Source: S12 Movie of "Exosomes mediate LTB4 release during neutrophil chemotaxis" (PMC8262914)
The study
The authors use human neutrophils and the neutrophil-like line PLB-985 to test how the lipid attractant LTB4 leaves cells migrating towards the primary attractant fMLP, and whether vesicles are involved.

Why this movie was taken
Two differently labelled populations are mixed and migrate under agarose towards fMLP (gradient about 50 pM/µm). Green Cytotracker: differentiated PLB-985 cells overexpressing the LTB4 receptor LTB4R1. Red Cytotracker: partner cells. CsH blocks the fMLP receptor FPR1; MK886 blocks LTB4 synthesis; DMSO is the vehicle. Rab27a and SMPD2 were chosen for knockdown because earlier work links them to exosome secretion; NS shRNA is the control. Six panels, green/red: top, DMSO/NS DMSO and CsH/NS CsH; middle, CsH/NS DMSO and CsH/NS MK886; bottom, CsH/Rab27a sh1 DMSO and CsH/SMPD2 sh2 DMSO. The caption says neutrophils, but the labels name PLB-985 lines. Stated timing: one image per 60 s for 60 min; no clock or scale bar. The side of the fMLP source is not marked.

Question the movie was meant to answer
Does the movement of the green cells depend on their own treatment and on which red cells they are mixed with?

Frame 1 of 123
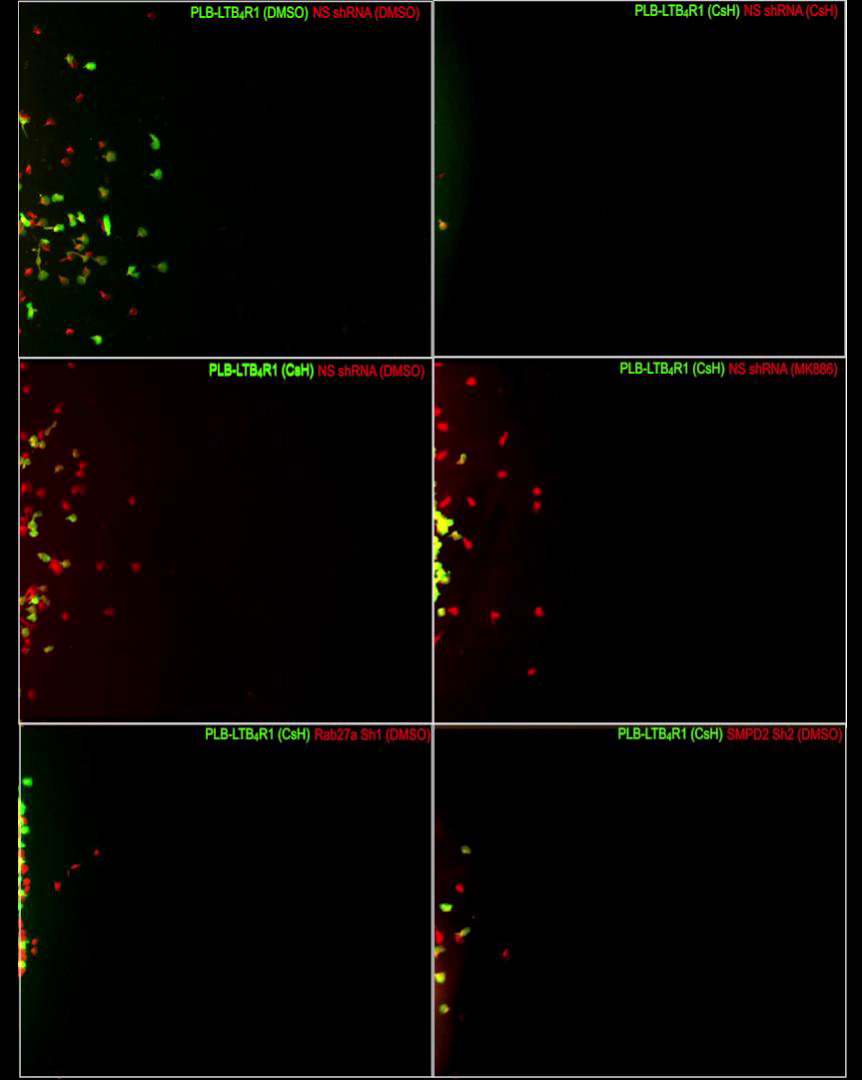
These are differentiated neutrophil-like PLB-985 cells, squeezed under agarose and crawling by pushing out an actin-rich front and retracting a myosin-driven rear. FPR1 senses fMLP and polarises them; in neutrophils, fMLP also triggers synthesis of LTB4, which relays the signal to neighbours through LTB4R1. Here CsH should blind the LTB4R1-overexpressing cells to fMLP, making them reporters of LTB4 from their partners. MK886 removes the partners' LTB4 synthesis, while Rab27a or SMPD2 knockdown tests whether its release needs exosome secretion.

Migration has probably already begun, since cells lie beyond what is presumably the loading-well edge, with the empty gel probably toward fMLP. With both populations uninhibited, LTB4R1 cells are among the leaders, some polarised with trailing tails. With both CsH-treated, almost no cells are out, as expected if FPR1 drives entry. Beside competent partners, several CsH-treated LTB4R1 cells have left the edge, some elongated, but partners lead. Beside MK886-treated partners, which are well advanced, most LTB4R1 cells are clustered at the edge. In the Rab27a mixture nearly all cells remain there; in the SMPD2 mixture a few of both are just out. Cell numbers and head starts differ, and a single frame cannot show responsiveness. Many LTB4R1 cells carry both signals, probably bleed-through or dye transfer.

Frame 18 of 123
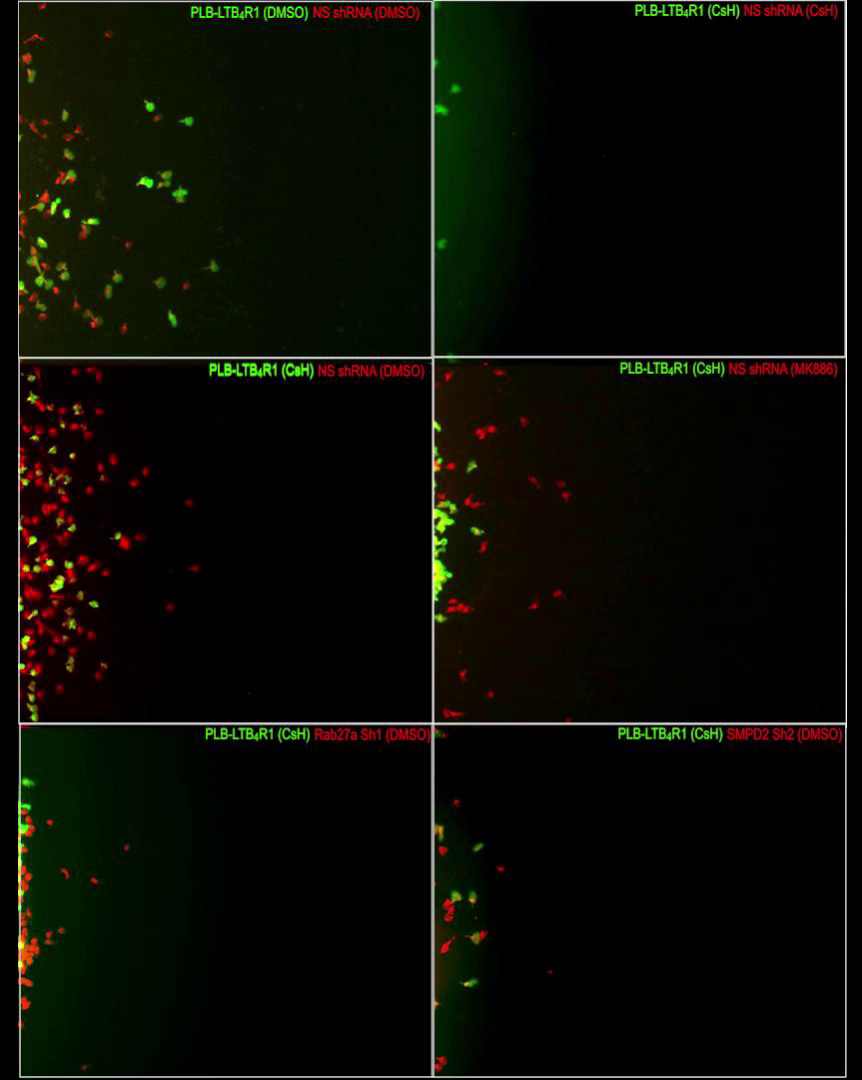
The uninhibited cells are now sustaining directed migration: the leaders move steadily away from the loading edge, trailing tails behind them, which supports fMLP lying on the far side. In the mixture where only LTB4R1 cells carry CsH, the partners keep a similar pace, and more cells of both kinds enter. Several LTB4R1 cells follow them, one keeping level with a partner well ahead of the others. With FPR1 blocked, that is what LTB4 relayed from partners would produce, though residual fMLP sensing remains possible: when both populations carry CsH, only a few cells edge out.

Beside MK886-treated partners, a few LTB4R1 cells creep forward but their cluster stays put. The partners also advance less, perhaps because they lose their own LTB4 amplification. LTB4R1 cells remain at the edge with Rab27a-knockdown partners and move only modestly with SMPD2-knockdown partners, consistent with poorer relay, but few partners entered either. Signal scaling fluctuates, so displacement is safer than cell counts.

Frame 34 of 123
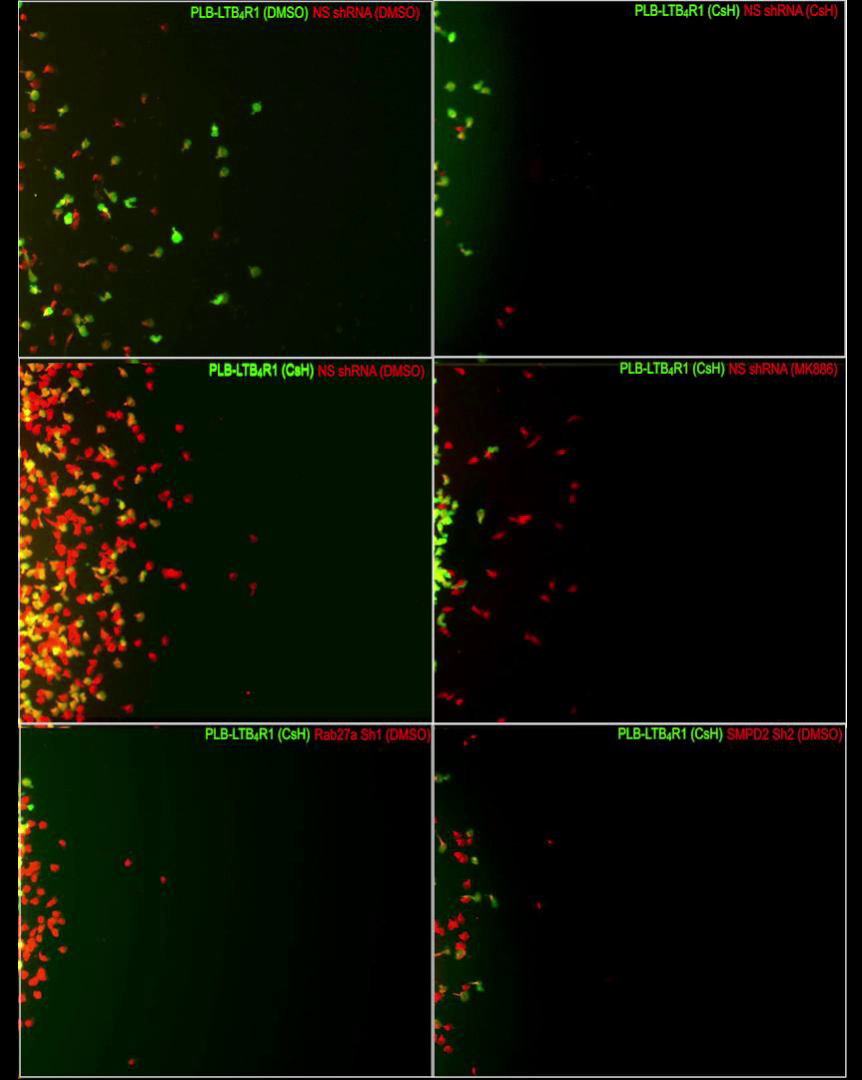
The competent partners and the LTB4R1 cells beside them are now advancing as a dense front. CsH-treated LTB4R1 cells pour in behind the leading partners, and their foremost members move steadily outward, as expected if partners lay down LTB4 as they respond to fMLP. Denser loading could also contribute, and no LTB4 is imaged here. Uninhibited LTB4R1 cells keep going and still lead their mixture.

Beside MK886-treated partners, the LTB4R1 cluster hardly moves, and the leading partners gain little ground while others catch up. Lost autocrine LTB4 could explain that slowing. Rab27a-knockdown partners now enter in greater number, so partner absence explains less well why LTB4R1 cells remain at the edge. Reduced LTB4 export could, but only a short row of LTB4R1 cells shows along that edge, and those that can be followed have not shifted since the start.

With both populations on CsH, about ten cells are now out, so the block is leaky. LTB4R1 cells beside SMPD2-knockdown partners, though some trail tails, lie only slightly beyond this baseline, and they began ahead of it, so their own advance is no larger.

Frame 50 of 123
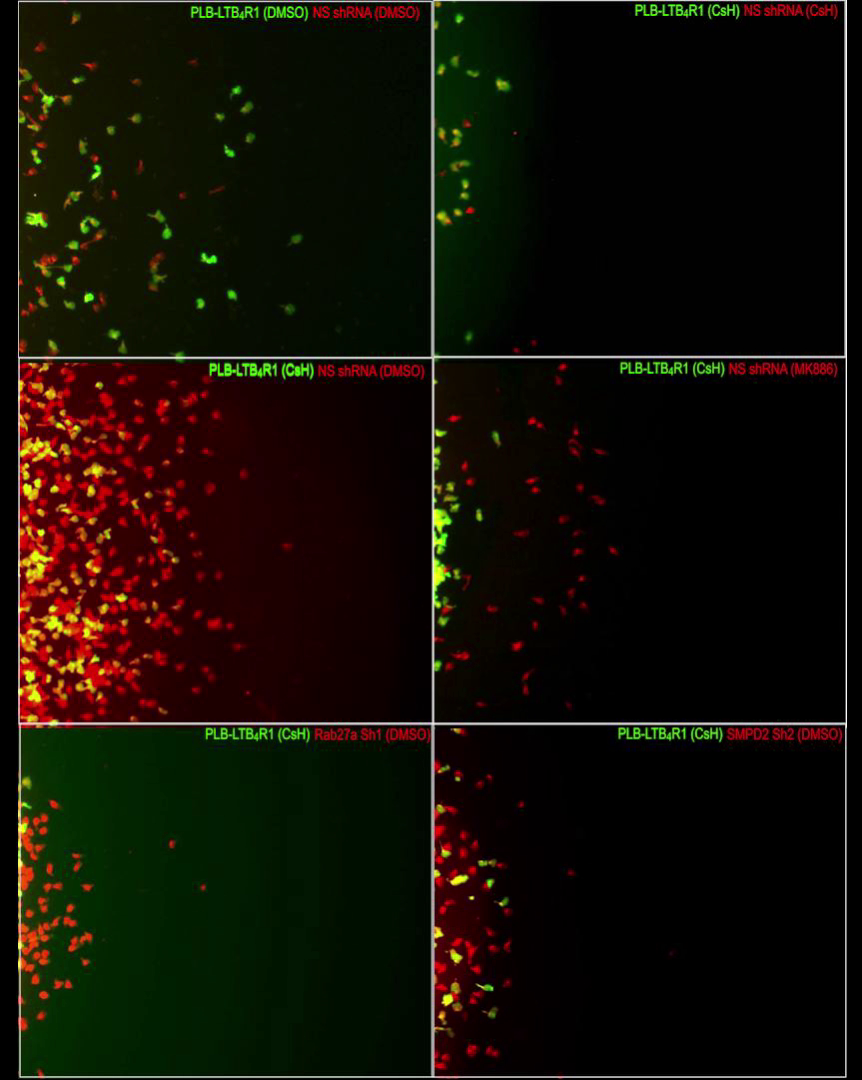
The partners keep responding to fMLP in every mixture where FPR1 is open, so what separates the mixtures is how well LTB4R1 cells follow. Beside competent partners, the foremost CsH-treated LTB4R1 cells creep farther out behind the leaders. Most remain in a dense band nearer the edge while partners spread beyond them, as expected if they depend on a relayed cue, though their own CsH block may also slow them.

The leading Rab27a-knockdown partners now advance about as far as competent leaders, and the group near the edge spreads outward, yet LTB4R1 cells stay at the edge. This fits a defect in LTB4 export rather than partner motility, although partners remain fewer here. The SMPD2 partners advance too, but their LTB4R1 companions gain about as little as cells in the mixture with CsH on both sides.

MK886-treated leaders also keep pace, so the slowing I noted earlier was not sustained; their LTB4R1 cluster still does not follow. Among uninhibited cells, one LTB4R1 leader stalls as others overtake it, so persistence varies between cells.

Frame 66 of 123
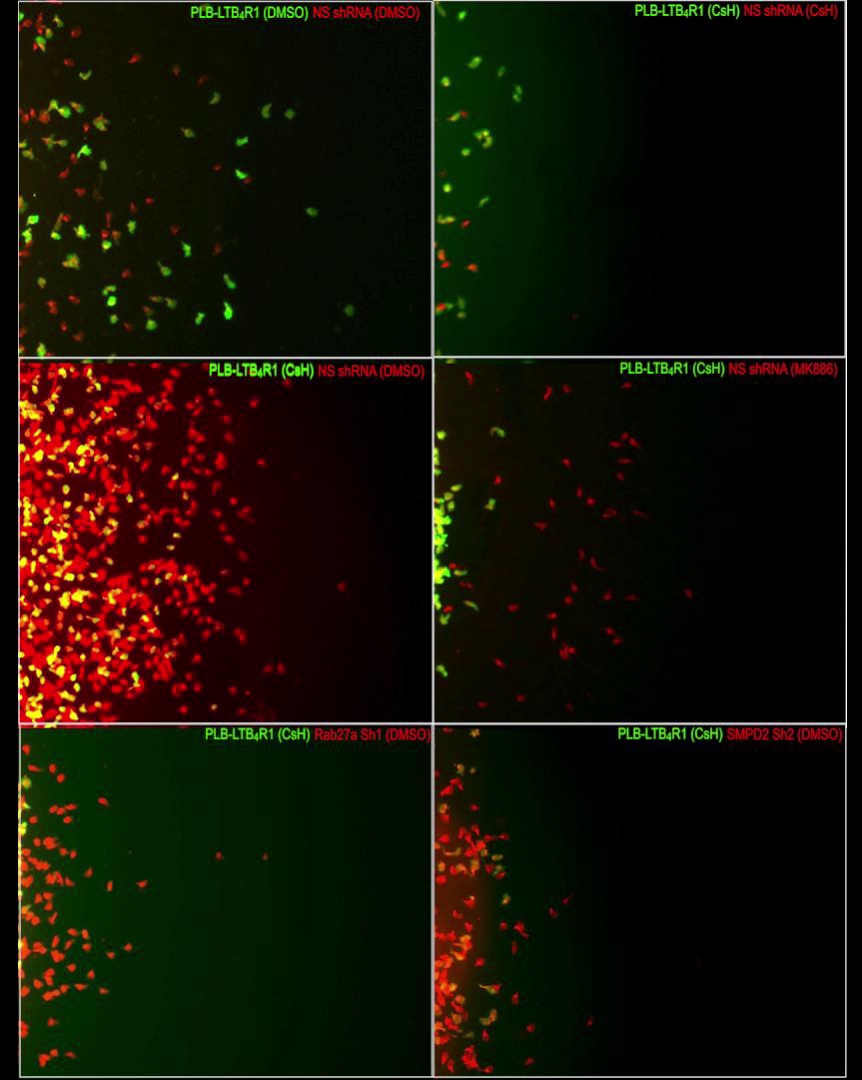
The difference between migrating and being recruited sharpens here: FPR1-competent partners of almost every kind carry on up the presumed fMLP gradient, while CsH-treated LTB4R1 cells follow in numbers only beside competent partners. There, the lead partner and the pack behind it advance, and LTB4R1 cells stay intermingled with the dense band. Their leading edge moves out by two to three cell diameters, about as far as the partner pack does, so they travel with their neighbours, as expected if partners carry the relay source with them; density alone could also help.

MK886-treated and Rab27a-knockdown leaders match the competent leader's pace, and the Rab27a group fans out, yet LTB4R1 cells remain at the edge in both. Sustained partner motility without recruitment favours lost LTB4 synthesis or export, though the Rab27a mixture shows only a few LTB4R1 cells to judge by. The SMPD2 case is less clean: its partners spread modestly, one forward cell barely advances, and LTB4R1 cells have lost the slight lead they had over the double-CsH baseline.

With both sides on CsH, one partner still moves steadily outward, so some cells probably retain fMLP sensing. Among uninhibited LTB4R1 cells, one leader persists while another makes only slight headway.

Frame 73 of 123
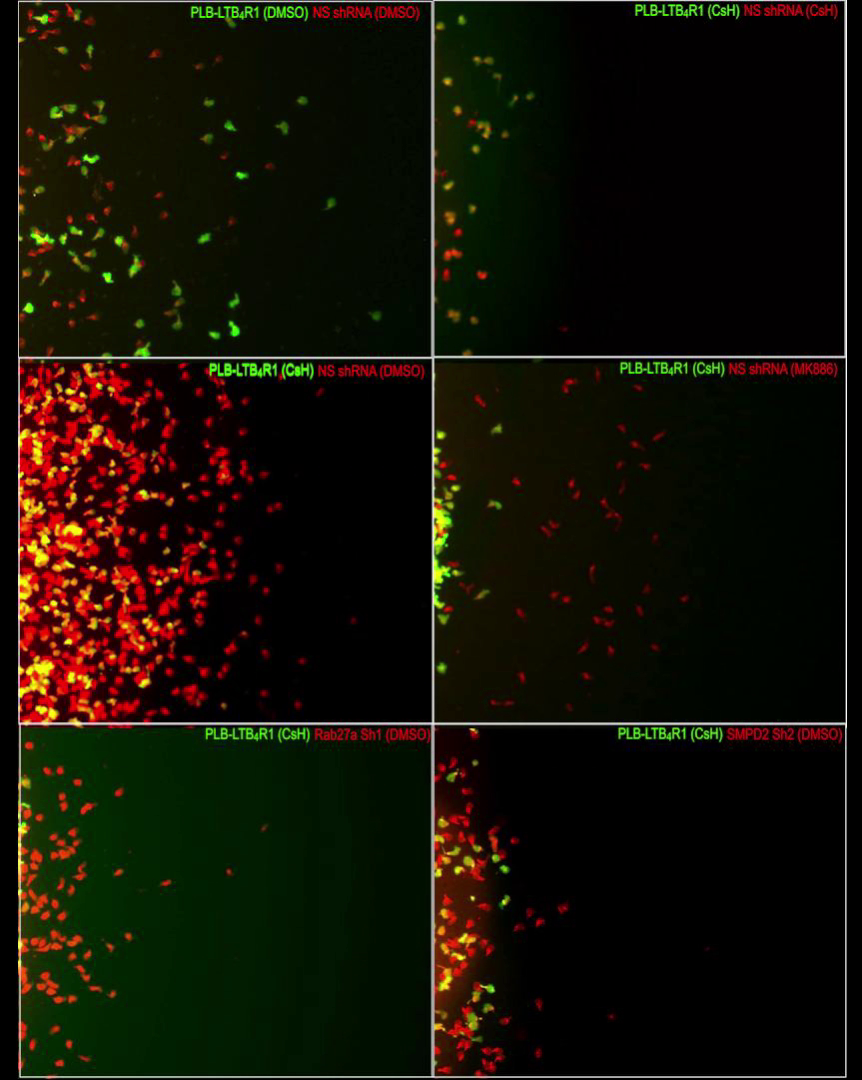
The migration is becoming less uniform: FPR1-competent packs keep moving outward, but the foremost partners lose persistence, while the recruitment pattern holds. Beside competent partners, more partners emerge ahead of the dense band, yet the lead partner moves mostly sideways. CsH-treated LTB4R1 cells remain mixed into the band, and their leading edge moves out about as much as the partner pack, by roughly one cell diameter. That suits a cue carried by the crowd rather than by the few leaders, though crowding or CsH could also limit how far they reach.

The MK886-treated leader stalls while cells behind it catch up, and the lead Rab27a-knockdown cell drifts sideways as followers gain ground. Because competent leaders also veer, this is weak evidence for lost autocrine LTB4. LTB4R1 cells stay at the edge in both. Some SMPD2-knockdown partners do advance, but their LTB4R1 companions do not visibly follow.

With both sides on CsH, the lone forward partner drifts back by about one cell diameter, a small loss against its long outward run, so residual fMLP sensing in a few cells remains plausible. Uninhibited LTB4R1 leaders still advance.

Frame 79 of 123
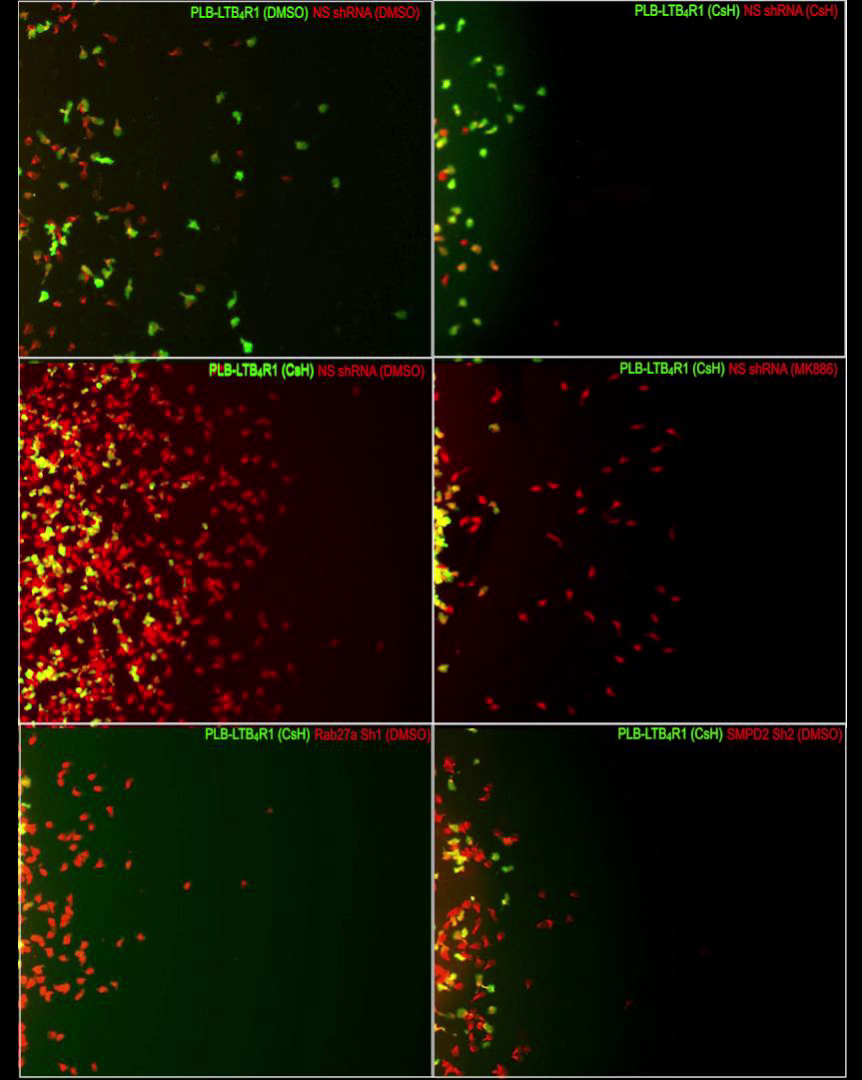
Fluctuating persistence, rather than failing motility, best explains the leaders' recent pauses. Beside competent partners, the lead partner that had veered sideways moves outward again and the next follows it. CsH-treated LTB4R1 cells stay mixed through the dense band behind, with no clear gain at their front; the rebalanced signals make counts there unreliable.

The MK886-treated leader still stalls while several followers draw nearly level, so most of these cells keep responding to fMLP. Yet the few LTB4R1 cells just outside their cluster barely move. The lead Rab27a-knockdown partner again moves largely sideways while the next two advance, leaving LTB4R1 cells at the edge. One SMPD2-knockdown partner moves outward, but its LTB4R1 companions hold position. Working partner chemotaxis therefore still does not recruit them, consistent with lost LTB4 synthesis or release.

With both sides on CsH, the foremost LTB4R1 cells creep outward slightly, so the SMPD2 mixture shows no recruitment above this baseline. Most uninhibited LTB4R1 leaders advance, though one moves mainly sideways.

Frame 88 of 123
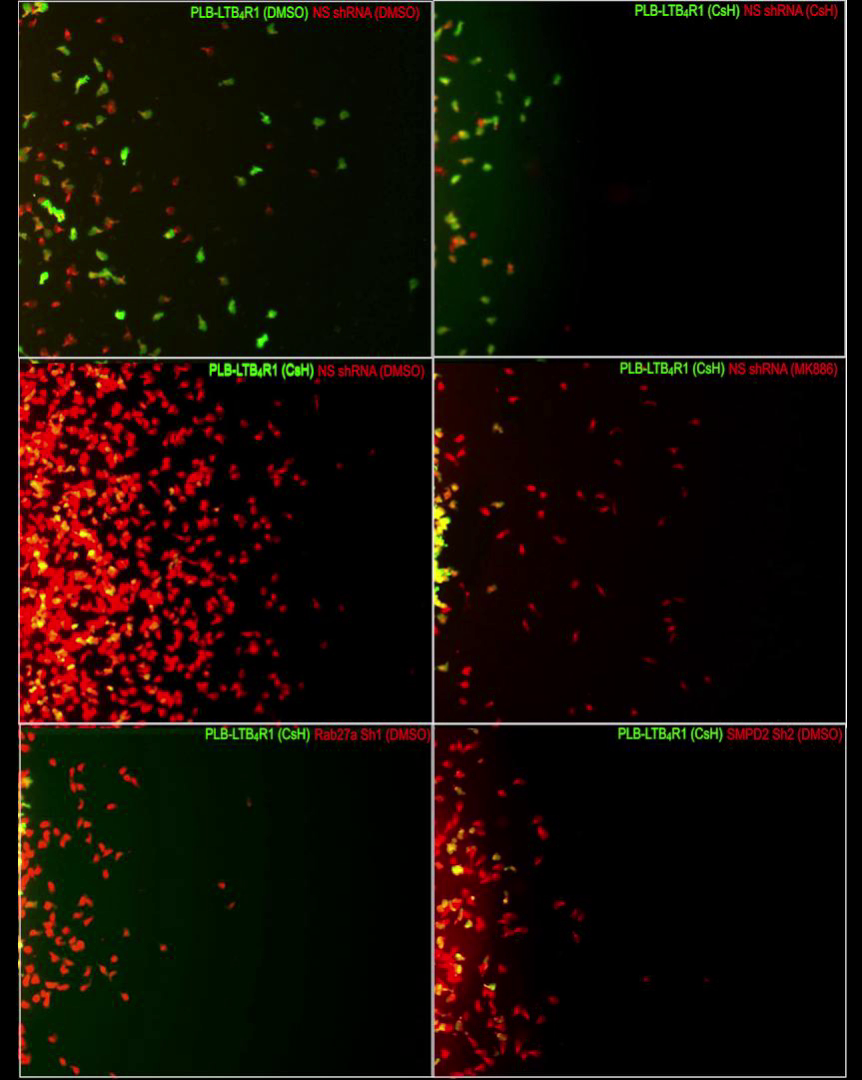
Individual leaders now lose or regain direction while the wider packs go on responding to fMLP, and recruitment still depends on the partner. Beside competent partners, the foremost partner keeps advancing but the next one moves mostly sideways. Most CsH-treated LTB4R1 cells stay within the dense band, but one at their front walks steadily outward among the forward partners, so recruited cells are still gaining ground. The apparent fading of the others is a rescaling of the signals, not a retreat.

Several MK886-treated leaders regain ground, so the earlier stall was transient and argues against a lasting need for autocrine LTB4. Their LTB4R1 cluster barely moves. The two foremost Rab27a-knockdown partners drift back as the third nearly catches them. Their earlier match with competent leaders no longer holds, so weaker partner persistence may contribute, although LTB4R1 cells remain at the edge while followers advance. More SMPD2-knockdown partners move outward, without clear gain by LTB4R1 cells.

With both sides on CsH, the foremost LTB4R1 cell and a partner creep outward, so the baseline still rises slightly. Uninhibited LTB4R1 leaders gain modestly, partly sideways.

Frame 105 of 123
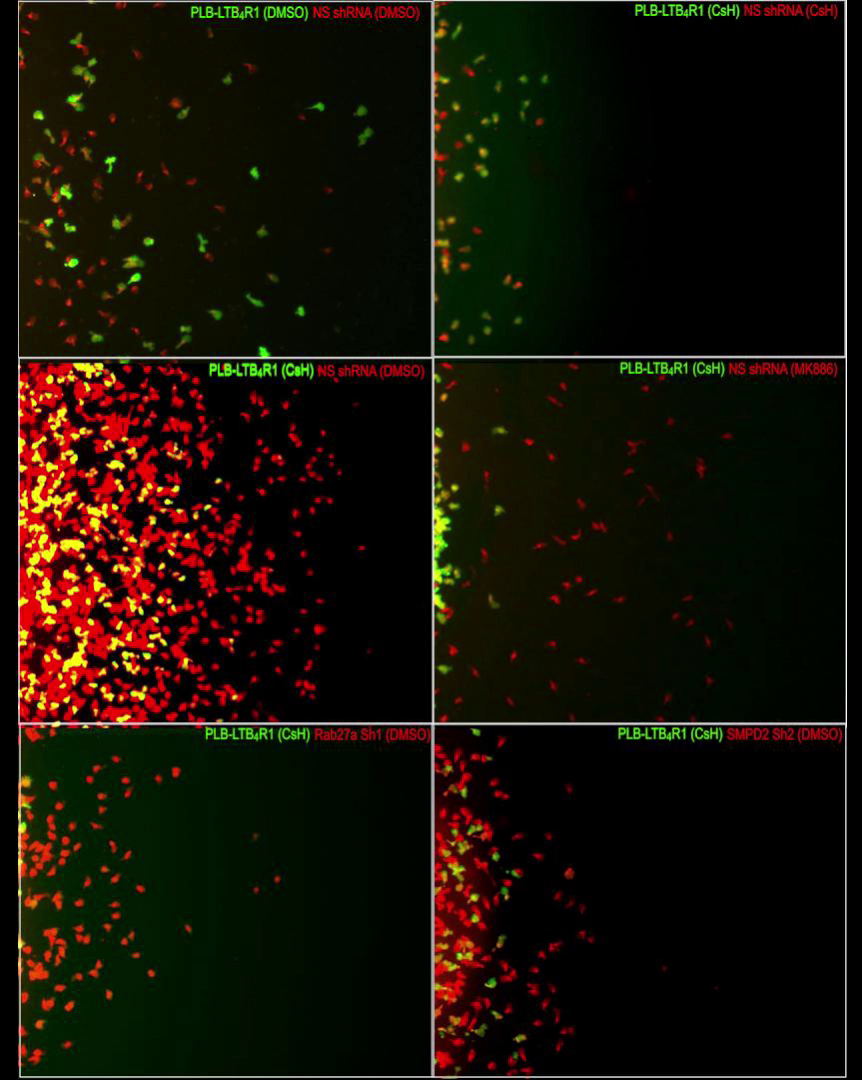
The FPR1-competent partners regain direction, and it still does not help LTB4R1 cells unless those partners can relay. The two Rab27a-knockdown leaders that had drifted back move outward again, and followers fan farther from the edge. Their lapse was therefore transient, which weakens my suggestion that poor persistence explains the missing recruitment; LTB4R1 cells remain at the edge. MK886-treated partners also gain ground, while the few LTB4R1 cells outside their cluster stay almost in place.

Beside competent partners, the forward pack spreads outward. CsH-treated LTB4R1 cells reappear in large numbers through the dense band as the signals rescale, confirming they had not retreated, and their leading edge now lies farther out, having moved with the partner pack but somewhat less far. The former lead partner is no longer seen; it probably left the field.

SMPD2-knockdown partners advance without clearly drawing LTB4R1 cells along. With both sides on CsH, the foremost LTB4R1 cell drifts back, but several others move up behind it, so the leak continues to build. Uninhibited LTB4R1 leaders continue outward, and the farthest has probably crossed out of view.

